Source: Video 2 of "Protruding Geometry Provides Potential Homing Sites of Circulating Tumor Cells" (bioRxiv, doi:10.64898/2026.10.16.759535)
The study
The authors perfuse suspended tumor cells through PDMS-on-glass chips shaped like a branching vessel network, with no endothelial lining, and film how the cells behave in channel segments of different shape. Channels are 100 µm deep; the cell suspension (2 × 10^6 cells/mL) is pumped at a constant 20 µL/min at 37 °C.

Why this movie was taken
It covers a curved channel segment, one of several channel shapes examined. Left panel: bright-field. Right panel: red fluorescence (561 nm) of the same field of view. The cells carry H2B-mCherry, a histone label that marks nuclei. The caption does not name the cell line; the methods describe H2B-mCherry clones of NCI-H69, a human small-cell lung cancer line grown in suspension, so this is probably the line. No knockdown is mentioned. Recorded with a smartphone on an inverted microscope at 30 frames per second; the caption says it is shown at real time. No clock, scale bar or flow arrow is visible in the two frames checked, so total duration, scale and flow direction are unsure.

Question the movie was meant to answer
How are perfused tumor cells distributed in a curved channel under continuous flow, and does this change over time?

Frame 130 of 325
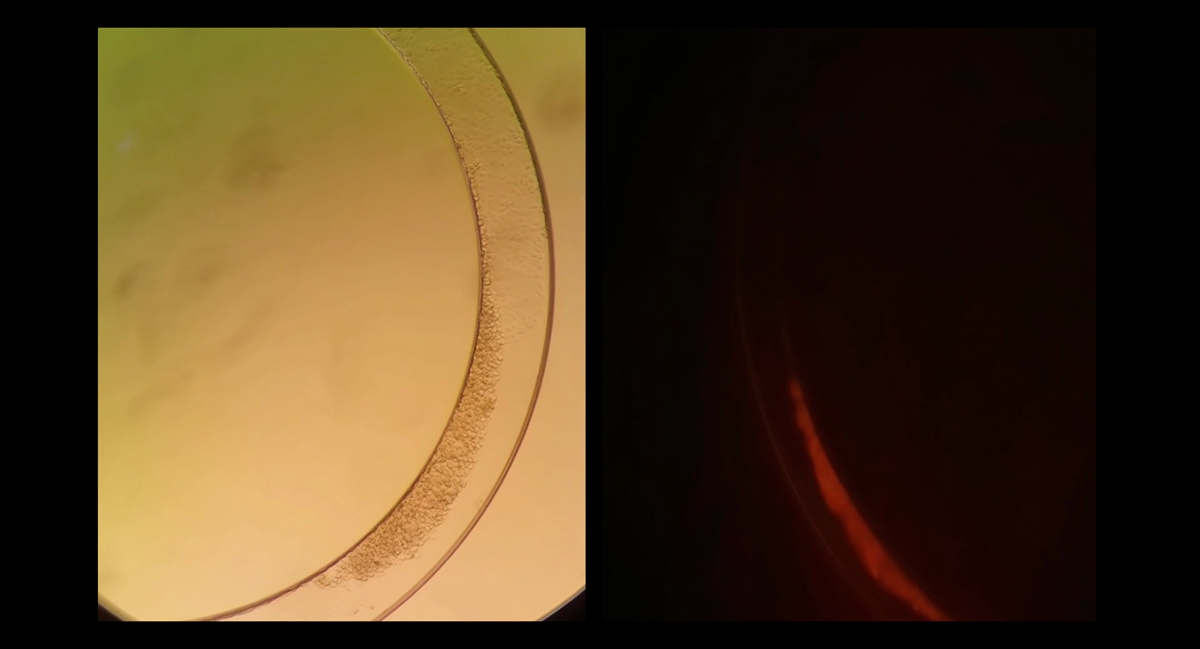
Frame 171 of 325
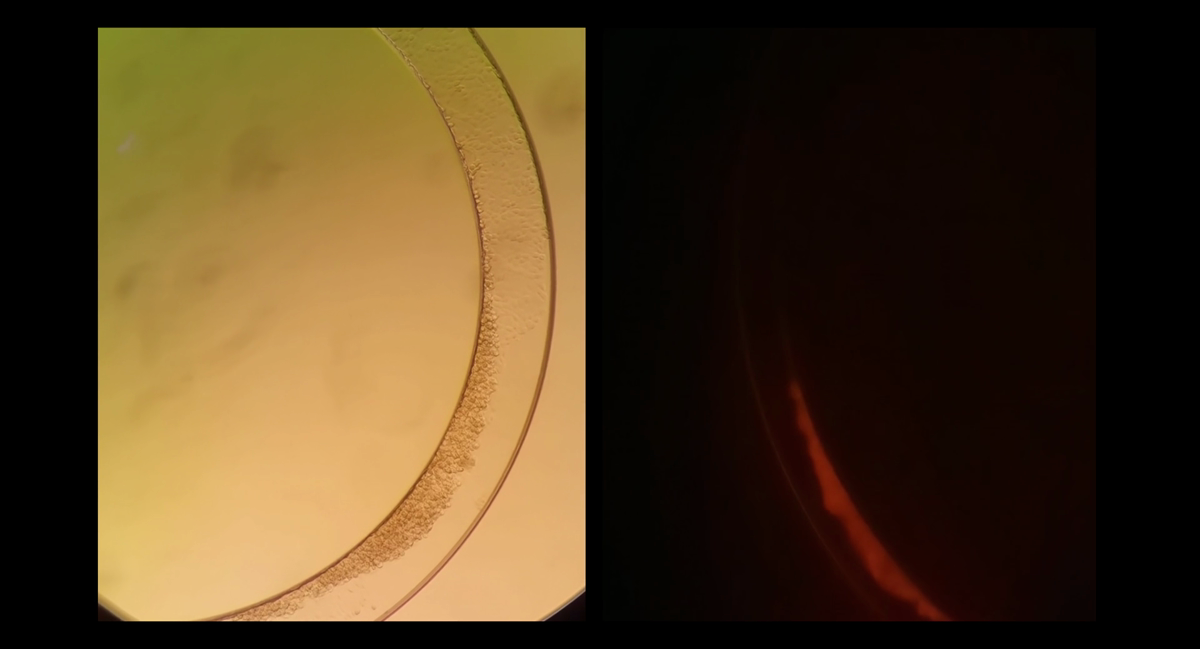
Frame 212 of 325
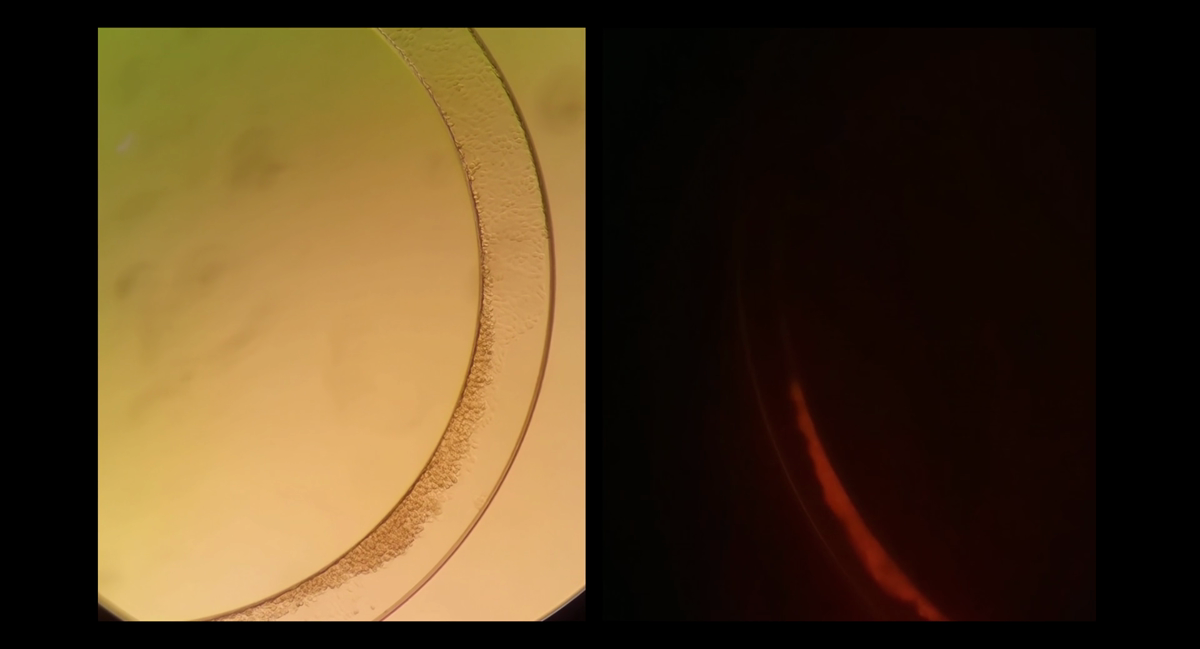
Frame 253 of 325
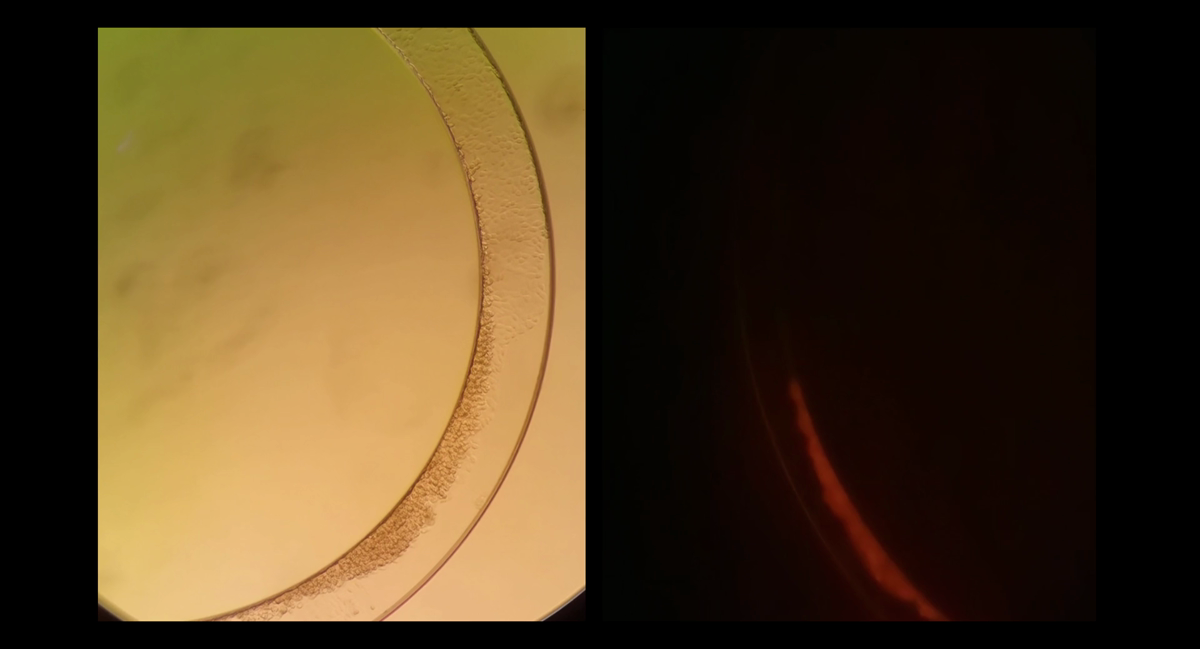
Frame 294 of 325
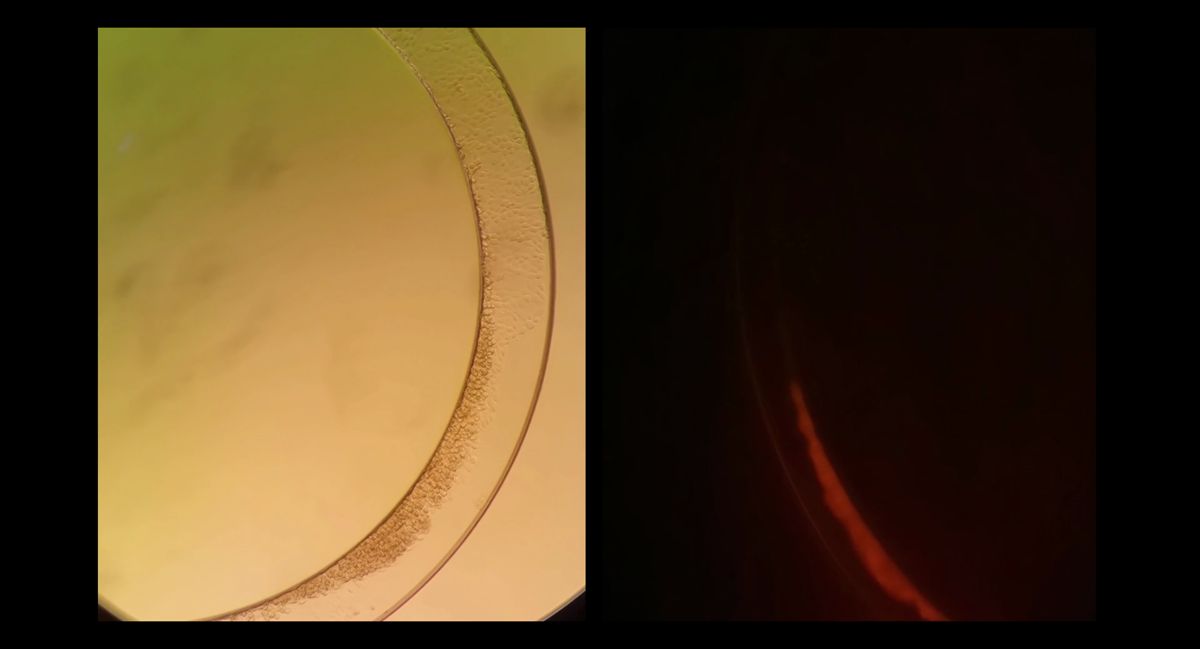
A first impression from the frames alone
Wall-anchored tumor-cell mass creeps layer over layer, and the creep slows at each interval. Seen: wall cells stay put while outer cells slide downstream, more the farther out they lie. My notes put the outermost slip at two to three cell diameters in frames 178-212, about one in 213-253, a bit over half in 254-294 and about half in the shorter 295-321. Neighbours stay in contact and width hardly changes after about frame 212. Established: a cohesive granular or viscoelastic body under steady drag can creep and then harden or reach a lower-drag shape. Inference: the mass may compact or strengthen its contacts under flow, so survival of a retained cluster would depend on its early seconds. Alternatives are falling flow, passive streamlining, or the cuts, which make the time base doubtful.

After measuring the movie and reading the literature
Clump of tumor cells shears, then creeps steadily
In one movie, one mass of tumor cells on the inner wall of a curved channel slides layer over layer; its sliding slowed about five-fold after one sudden jolt and then showed no further slowing, and the movie cannot tell whether fading flow or the mass itself is the cause.

The decisive test, flow speed in the open lumen, cannot be run on this movie, so the cause of the slowing stays untested. What follows concerns one mass in one movie.

A packed mass of tumor cells appears on the inner wall of the bend at frame 130 and creeps until a new burst of cells arrives at 322. The first reader saw its layers slide over one another, more slowly at each interval, and suggested that the mass compacts or strengthens under flow.

The layered slide is real. With the wall straightened, cells against the wall stay almost still while those farther out drift downstream, faster with distance. In frames 190-200 the rate rises from about zero to 0.37 px per frame at 32 px, roughly five cell diameters out. The method recovers known shifts.

The slowing is only partly as described. After a jump at 177-178, slip 26 px from the wall falls from about 1.1 to about 0.1 px per frame by frame 225. From 226 to 321 it shows no trend: 0.105, 0.090 and 0.106 px per frame. The reader's displacements are close to mine, but the last interval is shorter, so its smaller displacement is not a slower rate. Of four abrupt steps before tracked creep, only one is followed by a clean fall; the others are followed by a rise then a fall, a rise, and a flat rate.

Hardening is therefore not needed. Visible area is flat to slightly larger after frame 212, and between 181-190 and 227-250 the loose tail slows about eleven-fold against about four-fold in the packed body. I favour unsteady flow with an ordinary viscoelastic transient, at about even odds. Cells arrive in bursts, and one jump has a precursor frame, as a surge would. Evidence goes against this too: the upstream edge slows only two-fold, three of four steps lack a clean decay, and over 178-321 a power law of continued slowing fits as well as decay to a constant.

The time base is doubtful. Figure 3D labels give 3.6 s for what the movie plays in about 6.4 s, and Figure 3F uses another axis.

The paper plots accumulation area and invokes a viscoelastic network; I did not find slip between layers in it. None of three other movies shows a repeat, and none is a fair test. Fast deformation followed by steady flow is known for spheroids drawn into microchannels (PMC10045894). What remains new is a layer profile in one flow-deposited mass; nothing here bears on survival of the cluster.

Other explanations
1. Compaction or contact strengthening (about 15%). For: five-fold fall after frame 178; a power law fits as well. Against: no detected slowing for the last 95 frames, area flat to +6% after 212, loose tail slows most.
2. Passive streamlining or loss of the fastest cells (about 20%). For: area falls about 9% from 177 to 212 and cells move into the tail. Against: area is nearly flat from 190 to 224 (9354, 9256, 9408) while slip keeps falling.
3. Time base or splices (about 15% as the whole cause). For: Fig 3D labels span 3.6 s (2.588 to 6.199 s) from mass appearance to final growth, whereas frames 130-323 at 30 fps last 6.4 s; Fig 3F uses a third axis, about 4-10 s; four abrupt steps. Against: slip falls smoothly within 178-225 with no large jump. Whether the mismatch is uniform along the movie could not be tested.
4. Camera jitter or compression: does not explain the layer gradient, because slip is wall-referenced and grows with d. The backward motion at 130-131 (to -2 px at the outer edge, -0.1 at the wall) may be recoil but is one frame.

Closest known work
PMC10045894 (opened, passages): HEK293T, NIH3T3 and MCF10A spheroids in a microfluidic aspiration chip deform quickly and elastically, then flow at constant velocity, fitted with a modified Maxwell model. Same: fast phase then steady creep of a cohesive cell mass under load. Different: controlled step pressure and preformed spheroids; no wall-anchored mass or layer profile in the passages read. What is left as new: a slip-against-wall-distance profile in one flow-deposited tumor-cell mass in a curved channel, without known load. PMC7808575 (abstract opening only): shear stress and CTC cluster disaggregation; no creep result seen. PMC9192180 (abstract opening only): contraction of wall-adherent platelet clots after flow stops, an active compaction analogue.

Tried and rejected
A circle fit to the wall failed and was discarded; a spline wall was used. Static upstream cells as a drift control gave 0-5 valid patches per window, too few, so near-wall cells were the reference. The open lumen was searched for passing cells: frame-to-frame signal median 0.41-0.44 in 226-320 against 6.5 at 322 and 324, with occasional peaks, one at the 60-frame compression spacing; no usable tracer. An independent compaction test by packing density was not made: cell outlines are too coarse. Video 1: retained-cell speed fluctuates 0.5-2.4 px/frame over frames 160-285 with no monotonic fall; many windows had few matches. Video 3: ITGB3-RNAi corner occupancy drops from 8162 to 1017 px between frames 44 and 45, and later values often repeat in threes, so it is probably low-rate or spliced and cannot give loss kinetics. Video 4 has only a few free cells. Red panel not used for slip: its mass appears at frames 39-40, the bright-field mass at 130, so the panels are not synchronous.

